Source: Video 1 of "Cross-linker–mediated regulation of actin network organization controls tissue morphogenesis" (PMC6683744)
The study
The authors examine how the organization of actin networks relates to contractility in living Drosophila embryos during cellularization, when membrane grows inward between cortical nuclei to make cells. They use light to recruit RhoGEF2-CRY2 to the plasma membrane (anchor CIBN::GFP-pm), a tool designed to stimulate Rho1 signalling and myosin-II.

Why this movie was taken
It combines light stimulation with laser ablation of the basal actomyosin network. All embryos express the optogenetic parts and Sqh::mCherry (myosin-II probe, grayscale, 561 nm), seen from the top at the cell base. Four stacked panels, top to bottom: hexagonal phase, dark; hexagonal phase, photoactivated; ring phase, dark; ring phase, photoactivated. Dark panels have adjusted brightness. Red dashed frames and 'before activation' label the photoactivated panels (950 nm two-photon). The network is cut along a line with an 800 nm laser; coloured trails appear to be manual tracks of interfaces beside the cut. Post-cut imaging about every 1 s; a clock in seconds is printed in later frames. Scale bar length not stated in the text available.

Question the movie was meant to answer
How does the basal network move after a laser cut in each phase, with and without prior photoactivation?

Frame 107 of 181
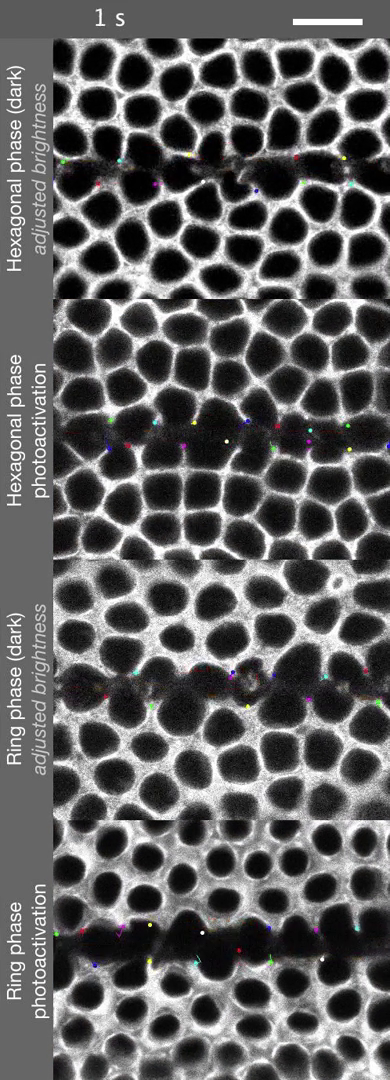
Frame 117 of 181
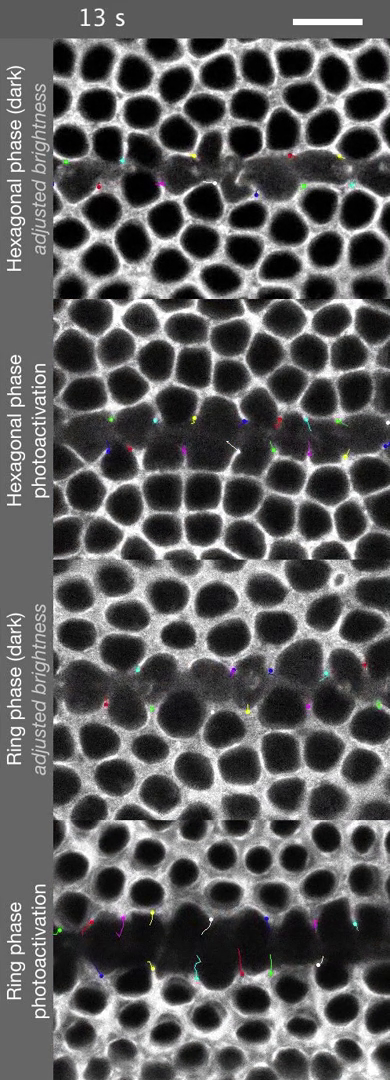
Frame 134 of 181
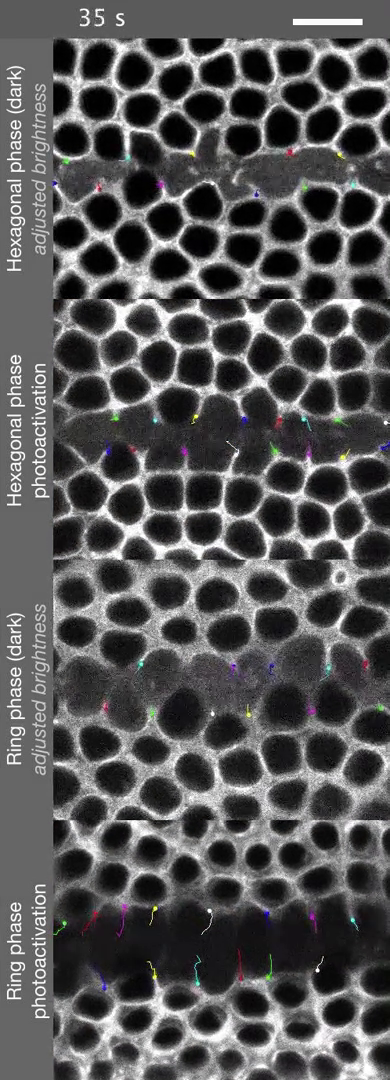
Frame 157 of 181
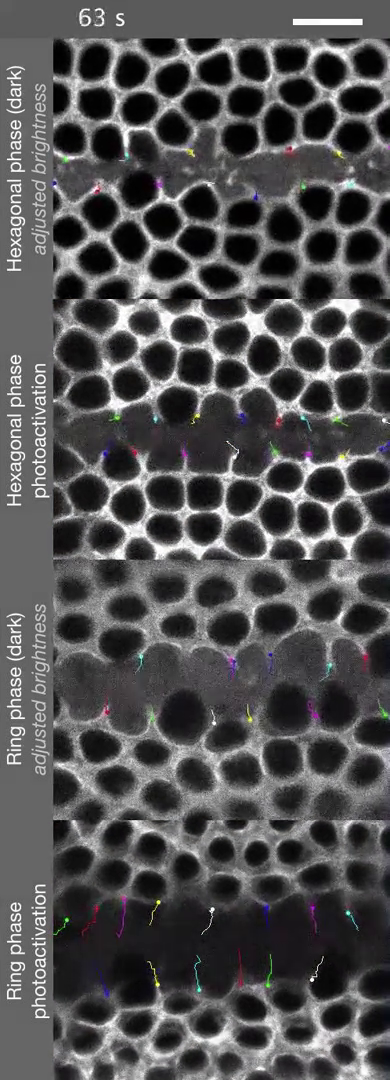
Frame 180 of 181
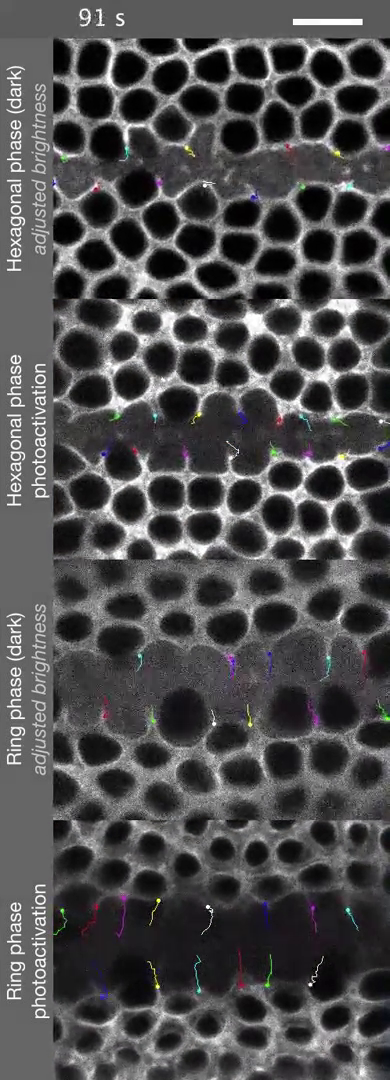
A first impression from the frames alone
The stimulated hexagonal mesh becomes ring-like after the cut while its cut edges stay put. Frames show: after about 6 s the cut edges nearly stop, yet intact openings go on shrinking (15 to 25% by about 91 s) and rounding. Borders and vertices thicken with Sqh::mCherry, whose signal does not fade as in the other embryos. Inference: light-driven Rho1 signalling may push bases toward ring-like geometry within about 1.5 min, with contraction used up locally rather than pulling the gap wider. Alternatives are normal progression, a change of depth, softer focus, or a response to the wound itself. The embryo was therefore not mechanically silent; its activity was not converted into opening.

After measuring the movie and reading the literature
Light-stimulated cell bases keep shrinking after a cut
In one light-stimulated fly embryo, cell bases went on shrinking by about a sixth and lost some of their corners after a laser cut while the gap nearly stopped opening; they were already shrinking just before the cut, so this is most simply the light-driven contraction that the same paper reports.

This rests on one embryo and one focal plane. The decisive controls, a stimulated uncut embryo with the same light dose, z-stacks and Rok inhibition, cannot be run from these files.

During early cellularization the bases of forming cells are framed by a hexagonal actomyosin mesh that later breaks into rings. The paper argues that the mesh resists myosin: light-driven Rho1 signalling contracts it weakly, and a cut opens no wider. The first reader noticed that in the stimulated hexagonal embryo the intact bases kept shrinking and rounding after the cut while the gap stayed narrow.

This is there. From frame 109 to 181, 26 of 26 paired openings shrank, 22 by more than 10%, mean 0.81. The dark hexagonal embryo, cut the same way, shrank slightly too (0.967), with 2 of 28 beyond 10%. Rounding is weaker than described: circularity does not move, but 21 of 26 openings lose corners, against 14 of 28 in the dark. The rows beside the cut part by 2.4 px within about 12 s and hardly more later, while the same measure sees 9.6 and 18.5 px in the ring embryos. Myosin signal holds here and fades in the other three.

Blur would shrink openings and remove corners, but borders here get slightly sharper. A clean change of depth remains possible. Ordinary development at its usual pace is unlikely, since unstimulated Video 2 is nearly flat at hexagonal depths.

Nor did the cut start it. In the 3 s before the cut 22 of 28 openings were already shrinking, by 1% on average, against 14 of 29 in the dark, and shrinkage is not greater beside the cut. The simplest reading is that contraction begun by the light was still running. The paper plots this course in uncut embryos, down to about 85% in some two minutes (Fig. 1M; Fig. S1B), and Fig. 2G shows this very embryo with small round bright openings in the stimulated area. Opening area after the cut is visible there but not plotted.

'Not mechanically silent' is right, and the authors call the response weak, not absent. That contraction is spent locally instead of widening the gap is untested.

One loose end: from first image to last, openings fall to about 0.67 (12-14 openings), well past 85%. But their spacing also shrank nearly uniformly by a tenth between frames 1 and 40, which may be compaction or a change of image scale. I would not build on it. A known response, low interest.

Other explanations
(a) Normal hexagon-to-ring progression: about 6%. FOR: rounding and shrinking are the normal next step (Fig. 4Q,R). AGAINST: Video 2 is nearly flat at hexagonal depths; the dark hexagonal embryo shrinks only 3%; non-activated regions are stable for 5 min.
(b) Focus or depth shift: about 6%. FOR: single plane; the dark ring embryo loses 14% with a gradient away from the cut (r about -0.85), as curvature and focus could give; a 3 px blur shrinks areas about 17% and lowers the corner measure. AGAINST: that blur lowers sharpness from 0.131 to 0.104, whereas it really rises to 0.139. Sampling another depth without blur is not excluded.
(c) Response to the wound: about 2%. AGAINST: began before the cut; weak in the dark cut embryo; not greater near the cut (0.845 near, n=10; 0.788 far, n=12).
(d) The cut frees a stimulated mesh to contract further: about 4%. FOR: the total seems to exceed the uncut limit. AGAINST: shrinkage does not speed up at the cut and is not greater near it.
(e) Display saturation: excluded as main cause; all thresholds show shrinkage.

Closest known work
Nearest: PMC6683744 (source; opened). Same tool, stage and embryo; shrinkage of stimulated hexagonal openings is measured in uncut embryos, recoil in cut ones. Left as new: only the numbers for area and corners after the cut, in one embryo.
PMC8081525 (GRAF, eLife 2021; opened): loss of a Rho inhibitor gives premature rings at the polygonal stage and hyperconstriction, with laser cuts at the basal network. Same idea that more Rho activity turns polygons into rings early; differs in being genetic, and its cut figure is summarised as hypercontractility in early and mid stages.
PMC6276876 (EMBO J 2018; opened): same RhoGEF2-CRY2 tool raising basal myosin about twofold; end of cellularization and gastrulation; no basal cut in the passages read.
PMC7717907, PMC4825652 and PMC4958320: seen in search results only, not opened.

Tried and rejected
First segmentation run gave no output, rewritten. Circularity: saturated, shows no change. Coloured dots as edge tracks: a check failed; a check confused heads with trails and gave negative displacements; not used. Phase correlation against frame 107 fails for large motion in the stimulated ring embryo, replaced by stepwise correlation. Shrinkage against distance from the cut: r=-0.7 on the upper side in one set, rho=-0.28, p=0.20 overall in another; not claimed. The total of 0.67 as proof that the 85% limit is broken: set aside because spacing changed nearly uniformly by a tenth between frames 1 and 40.

